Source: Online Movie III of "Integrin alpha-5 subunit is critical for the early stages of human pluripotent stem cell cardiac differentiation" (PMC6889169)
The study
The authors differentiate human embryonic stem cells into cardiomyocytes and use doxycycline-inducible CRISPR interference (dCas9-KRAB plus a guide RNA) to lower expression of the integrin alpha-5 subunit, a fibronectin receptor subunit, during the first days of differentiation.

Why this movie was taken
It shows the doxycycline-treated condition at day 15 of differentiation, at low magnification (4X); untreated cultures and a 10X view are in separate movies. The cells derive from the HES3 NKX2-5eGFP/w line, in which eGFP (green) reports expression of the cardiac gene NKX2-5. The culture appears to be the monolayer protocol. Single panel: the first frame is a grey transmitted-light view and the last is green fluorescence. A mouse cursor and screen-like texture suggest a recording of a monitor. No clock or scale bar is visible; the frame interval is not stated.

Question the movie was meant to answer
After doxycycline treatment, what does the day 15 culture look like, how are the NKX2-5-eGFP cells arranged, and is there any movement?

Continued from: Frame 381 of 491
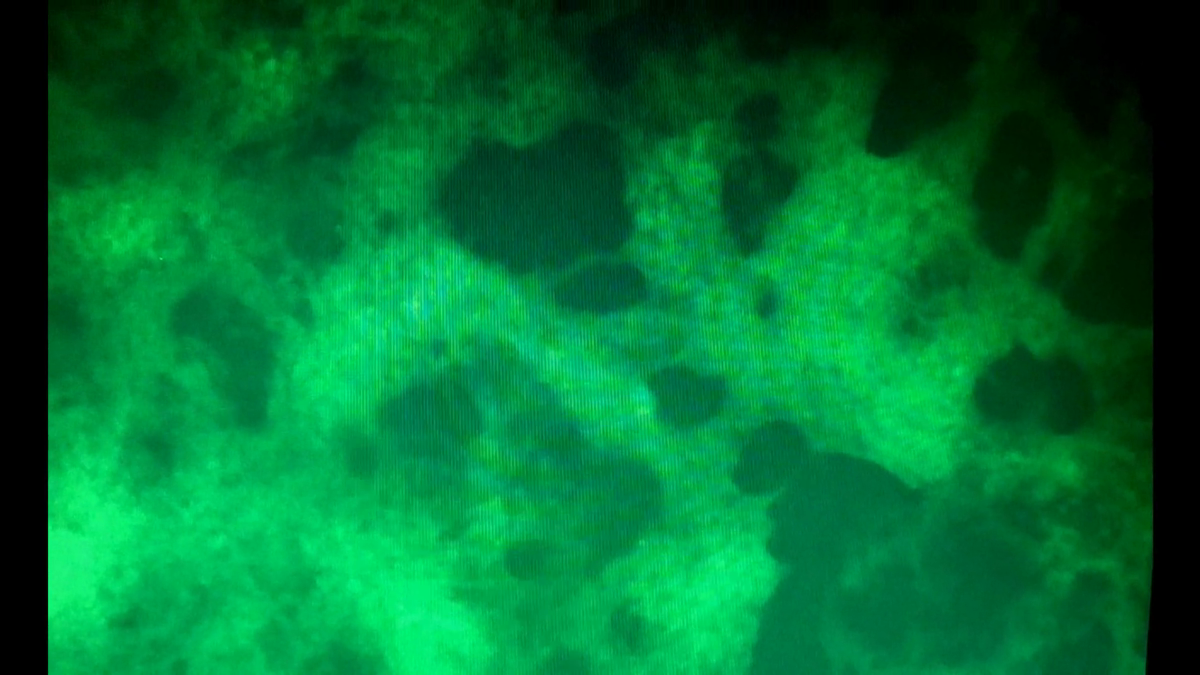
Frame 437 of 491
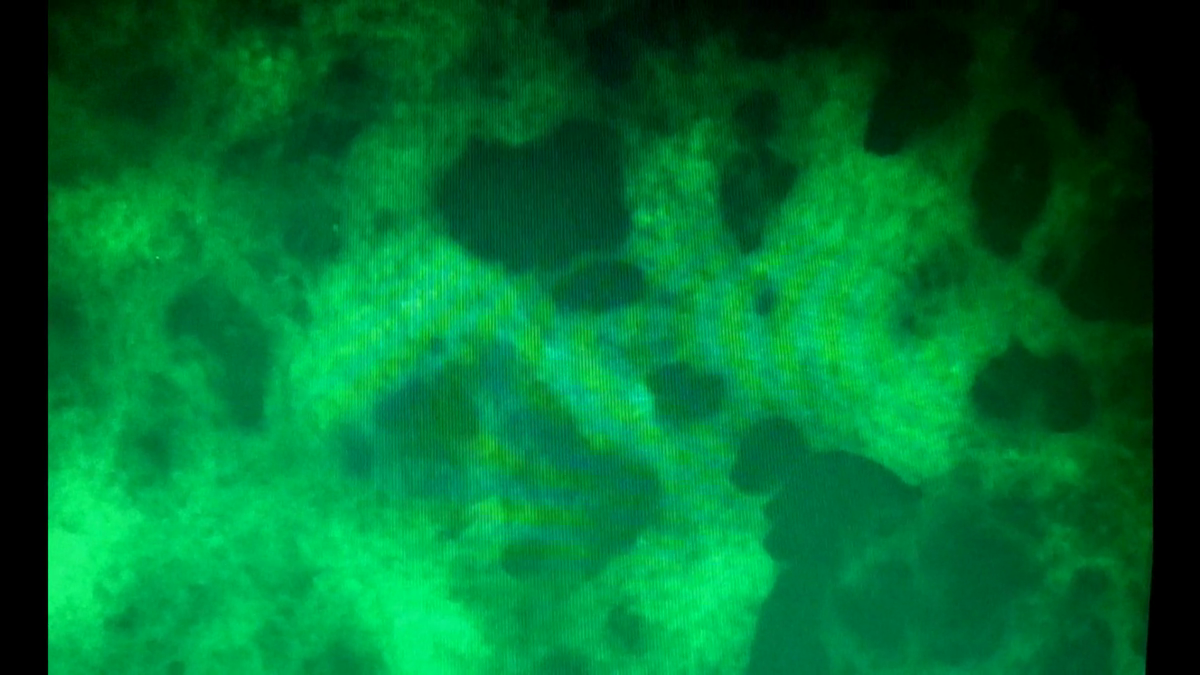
The NKX2-5-eGFP sheet rests and then beats near the end of this interval. Reporter-positive cells beside the two upper central holes begin to converge near frame 420, peak near frame 428, and by frame 437 have recovered most, though not all, of their resting spacing. This peak follows the previous one by about 76 frames, nearly the interval measured in transmitted light, so the layer keeps a steady, slow rhythm of about one beat every 2.5 to 3 seconds at ordinary video speed.

The curved stripes strengthening across the brightest sheets are screen interference; they cross reporter-poor areas too and are neither aligned myofibrils nor a travelling contraction. Faint, lacy reporter-positive strands cross the large reporter-poor area, but their signal is too weak to tell whether they shorten themselves or are only tugged.

Cardiac-lineage cells thus persist after doxycycline as a cohesive sheet that contracts spontaneously. Whether alpha-5 knockdown slowed or weakened that contraction needs the untreated cultures.

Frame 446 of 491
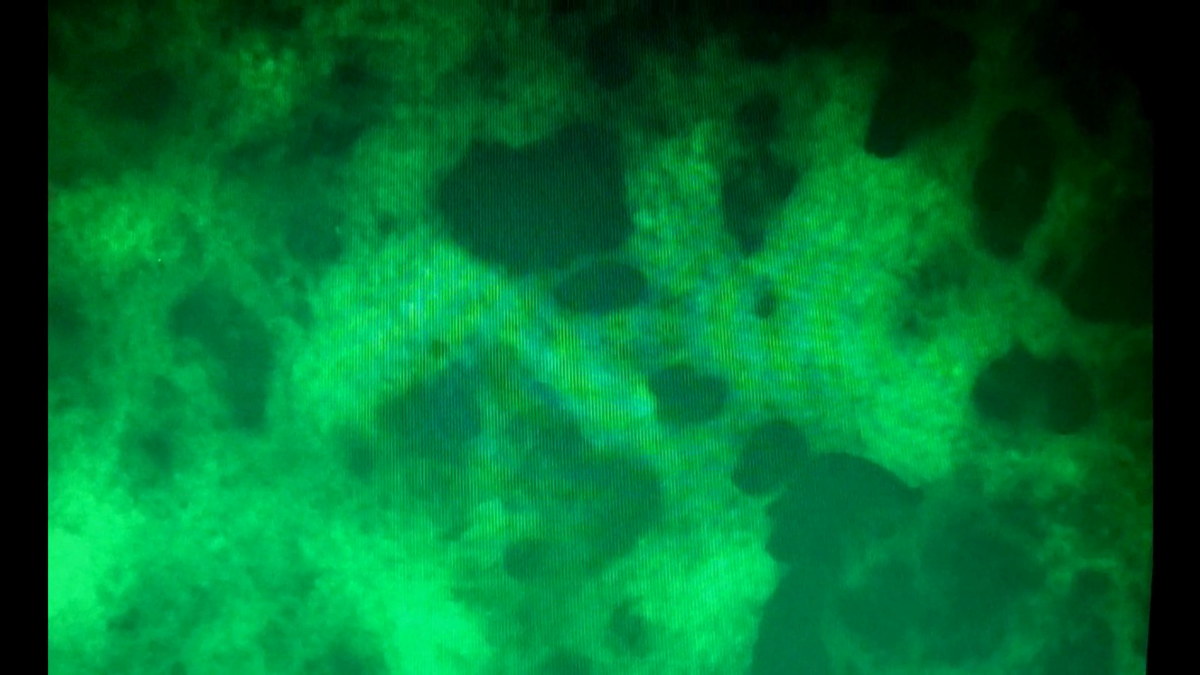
The NKX2-5-eGFP sheet is finishing its relaxation: over these nine frames, about a third of a second at ordinary video speed, the reporter-positive cells beside the two upper central holes recover most of the little shortening that remained from the beat just before. Relaxation is slower at its end than at its start, as expected when the last calcium is cleared and the stretched neighbours and matrix settle back. The remaining movement is much smaller than a cell and cannot be followed by eye.

The stripes over the brightest cells weaken and then return while the tissue beneath stays the same, which supports reading them as screen interference rather than myofibrils or a contraction wave. The strand between the two upper central holes stays intact through the beat, so the junctions and matrix holding it withstand this load.

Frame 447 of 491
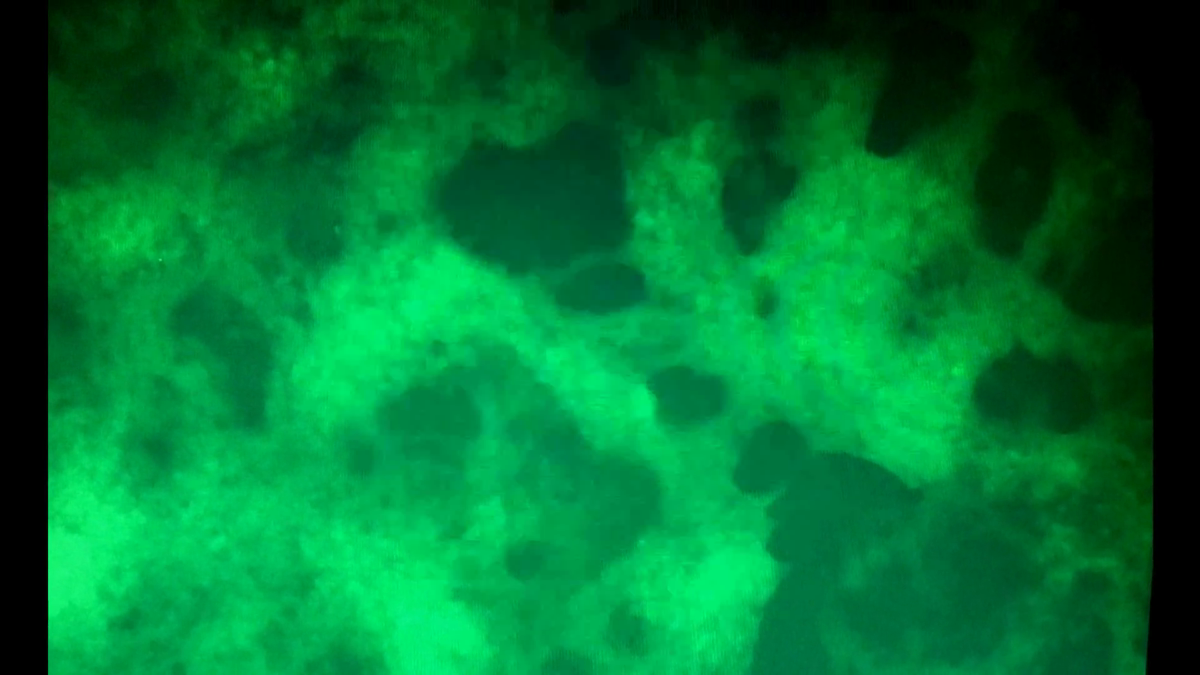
The NKX2-5-eGFP sheet is essentially at rest over this single-frame step, at the end of its relaxation: reporter-positive cells along the strand between the two upper central holes and around the neighbouring holes keep their margins in place. The central band looks brighter and smoother only because the screen interference drops out. A real rise in eGFP would need new protein to be made and to fold, which takes many minutes or longer, so NKX2-5 activity has not changed here.

With the stripes gone, the cells below the smaller upper hole appear as a smooth, faintly streaked band joining the reporter-bright sheets on either side. They may be cells elongated along a line of tension, which repeated pulling by the contractile sheet could favour, but residual interference could add to the streaks and at 4X they cannot be read as myofibrils.

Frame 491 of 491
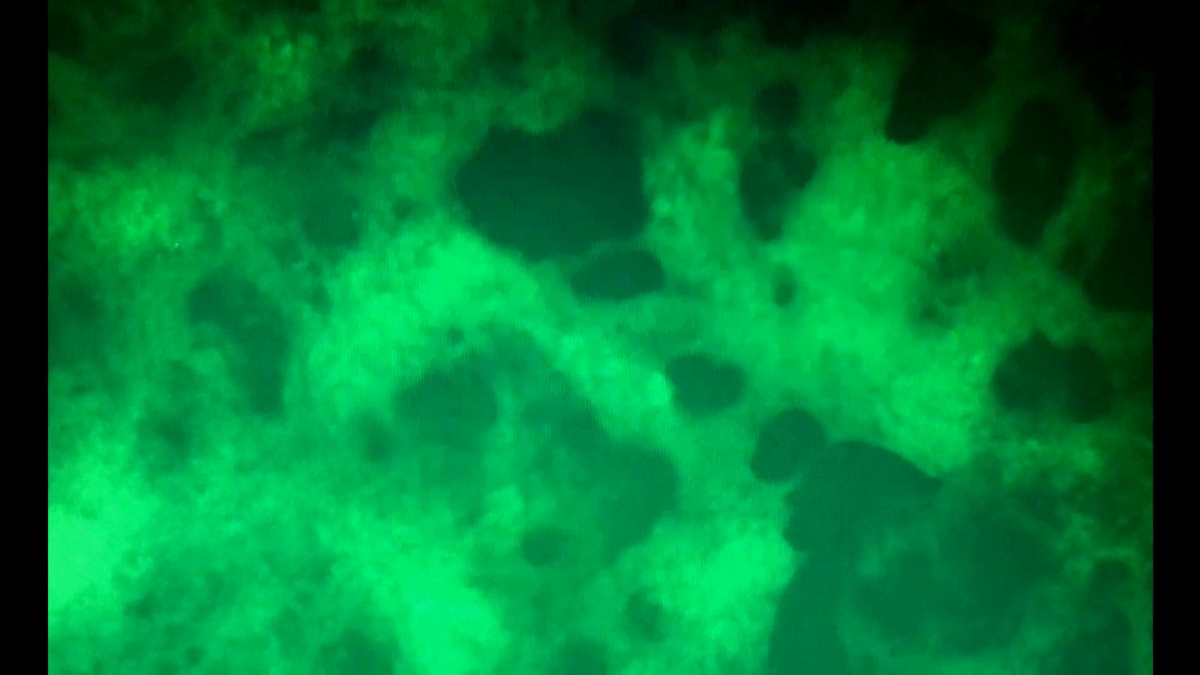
The NKX2-5-eGFP sheet ends the movie in the rest between beats. Reporter-positive cells around the central holes keep their spacing while the entire field slides together, which is movement of the recording. The last peak lies about 63 frames back, less than the 76 to 78 frames that separated earlier peaks, so no new beat is due before the movie stops and this stillness is not a loss of beating.

Overall, the doxycycline-treated culture holds abundant NKX2-5-expressing cells in a cohesive, hole-riddled sheet, part of which contracts rhythmically and pulls on the rest. Early alpha-5 repression evidently abolished neither cardiac-lineage entry nor spontaneous contraction here, if knockdown was effective. The beats are slow, at about 20 to 24 a minute at ordinary video speed, and move most cells by less than their own width. Whether alpha-5 loss set that pace, limited the contracting area or opened the holes cannot be judged from treated cells alone.

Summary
Human embryonic stem cells were guided toward heart muscle while doxycycline, given on days 0 to 3, drove dCas9-KRAB to repress the integrin alpha-5 gene. Alpha-5, paired with beta-1, anchors cells to fibronectin and supports spreading, survival and mesodermal migration.

At day 15, transmitted light (frames 48 to 268) shows a dense, attached layer with small gaps. It is relaxing from a contraction as the view opens, then beats at frames 123 and 200. After the switch to fluorescence (frames 269 to 491), NKX2-5-eGFP marks broad, connected sheets around rounded, reporter-low areas, many of which appear to hold cells in transmitted light. The sheets beat near frames 276, 352 and 428 and rest in between.

Each beat draws cells toward one patch, within a bright reporter-positive sheet beside the two upper central holes, while neighbouring strips stretch. The matching pattern in both views indicates the same field. Most cells move less than their own width, so the beats are easily missed. Peaks within each view lie 76 to 78 frames apart, about 20 to 24 beats a minute at ordinary video speed; no clock is visible.

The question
The movie answers it. The culture is a dense, mostly continuous layer with small gaps and a sparser lower-right region (frames 48 and 106). NKX2-5-eGFP cells form wide, joined sheets and bands around reporter-low areas (269, 437 and 491). There is movement: slow, regular, small contractions centred on one part of the sheet (frames 115 to 135, 192 to 213, 344 to 365 and 420 to 440). Drift is shared across the field, and the bands in 437 are screen interference.

The study's untreated 4X movie shows a more continuous reporter sheet with many round holes, so holes alone are not a sign of knockdown. It beats every 24 frames or so, about three times as often if the frame rates match, and its cells move roughly twice as far in transmitted light. These are single fields, so they suggest, but do not prove, that early alpha-5 repression weakens or slows contraction.

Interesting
1. Contraction is confined mainly to one reporter-positive sheet, while the equally bright arched band does not shorten alike (frames 123, 200, 352 and 428). Its cells may be less mature, uncoupled, or simply stretched by stronger neighbours. Confidence is high that the beat has a fixed centre and low on cause. Test: calcium imaging of the same field, then troponin T, alpha-actinin and connexin-43 staining.

2. The treated beats are slow and small here, yet pace is not consistently altered. In the study's separate 60 frames-per-second recordings, treated and control cells beat at nearly the same interval, about 0.7 seconds, while treated cells move far less; the treated 10X view beats only about every 120 frames. Reduced force or contracting area may be a steadier effect than slow pacing. Confidence is moderate for smaller movement and low for rate. Test: paced contraction at 37 °C in many treated and untreated fields, with an unrelated guide RNA as control.

3. Abundant NKX2-5-eGFP after alpha-5 repression (frames 269 to 491) agrees with work in which blocking alpha-5 did not stop human stem cells from forming cardiomyocytes, whereas blocking alpha-4 did [PMC9236614]. Other fibronectin receptors may compensate, or some cells may have escaped knockdown. Confidence is high that cardiac-lineage cells remain and low on why. Test: alpha-5 staining at day 3, and combined alpha-5 and alpha-4 repression.

4. Reporter-low areas have smooth borders and extend beyond bare gaps (frames 106 and 269), and faint reporter-positive strands cross the sparse lower-right region (437 and 491). Cardiac and non-cardiac cells may have sorted apart or grown as separate patches. Confidence is moderate that cells occupy these areas and low on cause. Test: troponin T, vimentin and CD31 staining at high magnification, and mixed, labelled clones.

